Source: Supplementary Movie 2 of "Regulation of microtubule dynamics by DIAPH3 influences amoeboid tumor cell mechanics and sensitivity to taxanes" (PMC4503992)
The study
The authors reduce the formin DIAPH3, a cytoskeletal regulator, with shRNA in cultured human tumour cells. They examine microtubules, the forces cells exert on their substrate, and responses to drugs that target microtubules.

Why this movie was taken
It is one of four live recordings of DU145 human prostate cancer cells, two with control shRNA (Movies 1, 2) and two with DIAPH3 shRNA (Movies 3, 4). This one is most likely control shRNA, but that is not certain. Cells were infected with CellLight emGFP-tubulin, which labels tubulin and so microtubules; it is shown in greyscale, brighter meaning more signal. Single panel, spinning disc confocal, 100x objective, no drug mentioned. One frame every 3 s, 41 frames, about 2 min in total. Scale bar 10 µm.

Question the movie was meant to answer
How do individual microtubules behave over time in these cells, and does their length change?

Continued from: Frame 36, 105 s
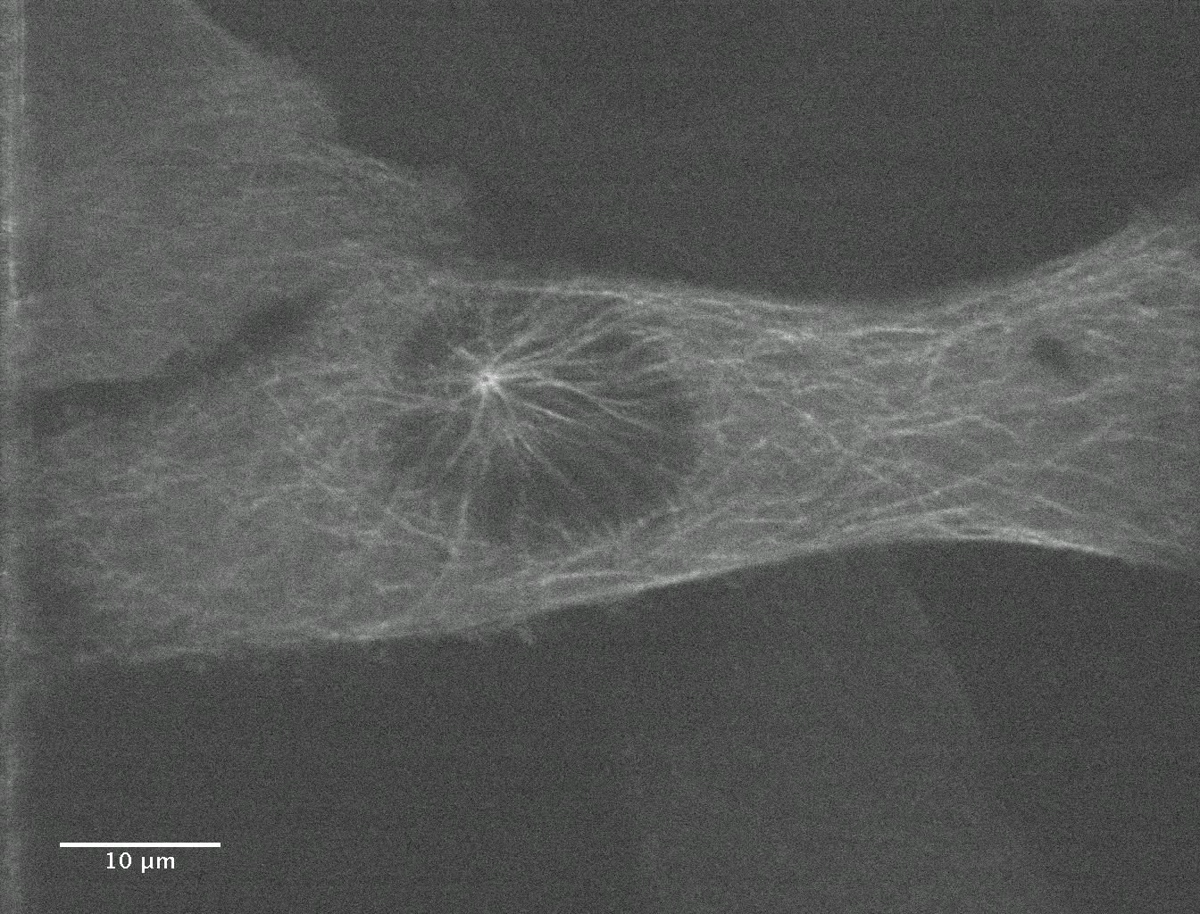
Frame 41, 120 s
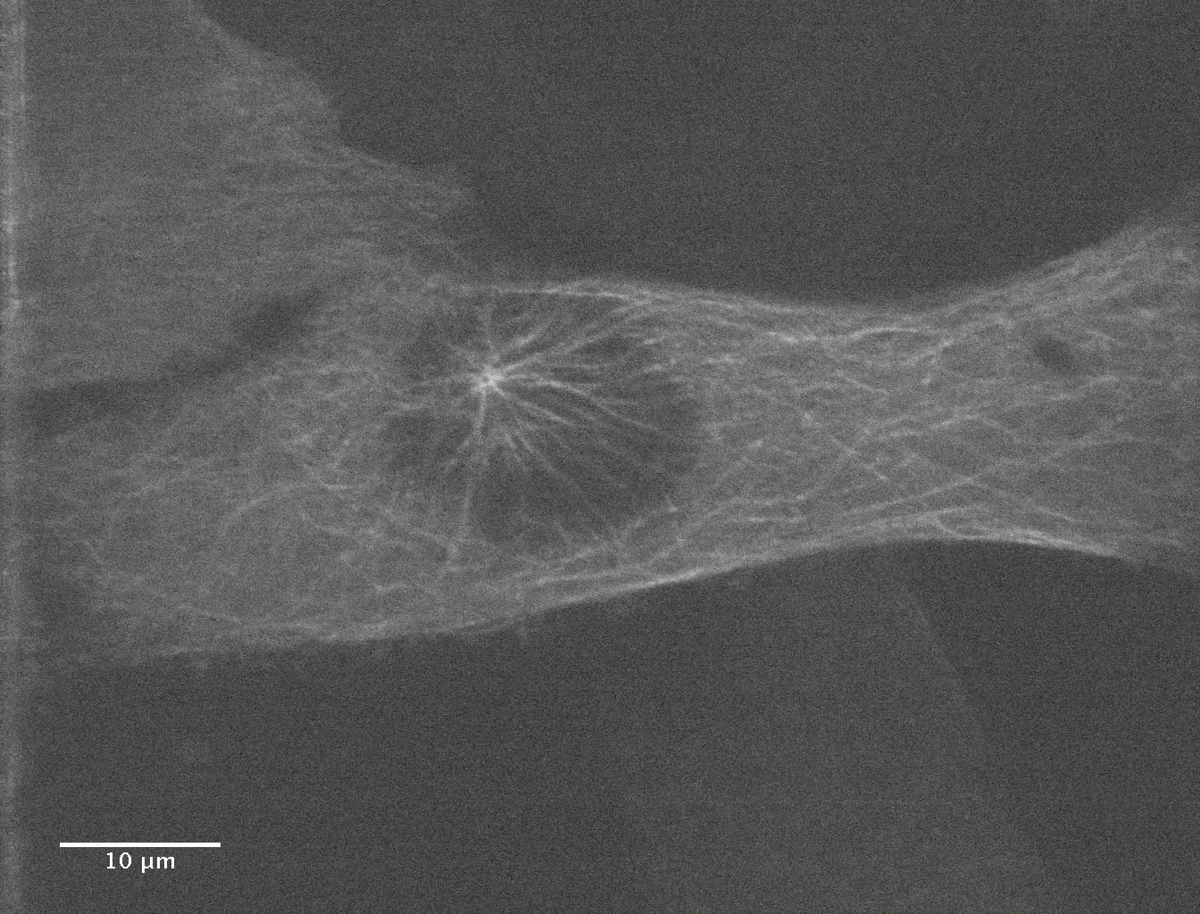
The cell ends the recording with its centrosome, radial array and edge bundles in place, while single microtubules still change between them. The best candidate for shortening is the curved continuation below the nucleus. At 105 s it can be followed faintly from the nuclear margin nearly to the lower edge; by 108-111 s its outer half is lost while a stretch of about 3 µm remains, and by 120 s only a short stub is left. Loss from the outer end inward fits catastrophe, but about 3 µm in 3-6 s exceeds the mean shrinkage of 11-17 µm/min for GFP-tubulin in other epithelial cells [PMC3610906]. The line is also close to the noise and has come and gone before, so tilting out of focus remains possible.

At the lower edge, the curved branch of the bundle is now as bright as the weakened main strand, so bundles too are rearranged within minutes. In the narrow region, the ascending and descending filaments keep the extent they gained earlier and the lower X persists. In the broad region, slanted filaments beside the nucleus fade and a long arc stands out again, probably existing polymer bending or entering focus.

Over two minutes, this cell shows much bending and exchange through focus, with a few plausible but unproven length changes.

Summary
This interphase DU145 cell keeps a stable microtubule framework while single filaments bend, shift and, in a few places, probably lengthen within it. The centrosome lies over the nucleus and moves only about 0.5 µm in two minutes, and many radial microtubules and both edge bundles persist. Anchorage, crosslinking and slower turnover could all contribute to this stability, but none was tested.

In the narrow region, one filament of a lasting X bowed about 0.4 µm sideways at 15 s and was straight again by 21 s. Its outermost 2 µm were lost from the old course at about 39-54 s as the crossing shifted, and a new, longer course filled in by 84 s. The descending filament beside the nucleus extended about 3 µm between 51 and 72 s and then held. A tight arch stood out at about 69-78 s. Along the lower edge, a curved branch separated from the bundle after about 80 s while the main strand weakened. Filaments below the nucleus and arcs in the broad region appeared and faded within seconds, as exchange through the optical section would produce. The cell loses more than half its signal, and its neighbours dim too, which is most likely bleaching and should not be read as depolymerisation.

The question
The movie answers partly. Individual microtubules change shape and position over seconds while the array persists. The best evidence for lengthening is the descending filament, whose visible end advanced at roughly 10 µm/min, matching mean plus-end growth of 8.5-11.5 µm/min for GFP-tubulin in other epithelial cells [PMC3610906]; the ascending filament's gain at 48-84 s is a second candidate. Faint signal along both paths means that focus is not excluded. Shortening is less certain: the curved continuation below the nucleus lost its outer half at 105-111 s, but it is near the noise and had come and gone before. A straight filament that reached the lower edge at 84 s faded along its whole length by 90 s, which favours leaving focus. These few candidates cannot define the cell's rates, and one control cell cannot show what DIAPH3 does.

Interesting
1. The lower edge carries small tubulin-positive projections or particles at 0 s that are fewer by 120 s, when the margin looks smoother. They could be retraction remnants, small blebs or shed material. Confidence is low, because bleaching also hides faint structures. A membrane marker with bleaching correction would test this.

2. The concave edges hold persistent microtubule bundles, which may be stabilised where the cell is under tension, yet the lower one visibly splits and redistributes its strands in the last 40 s. The bundle therefore outlasts its internal arrangement. Photobleaching recovery, staining for acetylated tubulin and traction maps would help.

3. A tubulin-poor oval, about 2-3 µm long, stays in the narrow region and shifts less than 1 µm. It may be a vacuole or large organelle held by the surrounding network. Exclusion of tubulin is fairly clear, its identity a guess. Membrane and lysosome dyes could identify it, and nocodazole could test whether microtubules hold it.

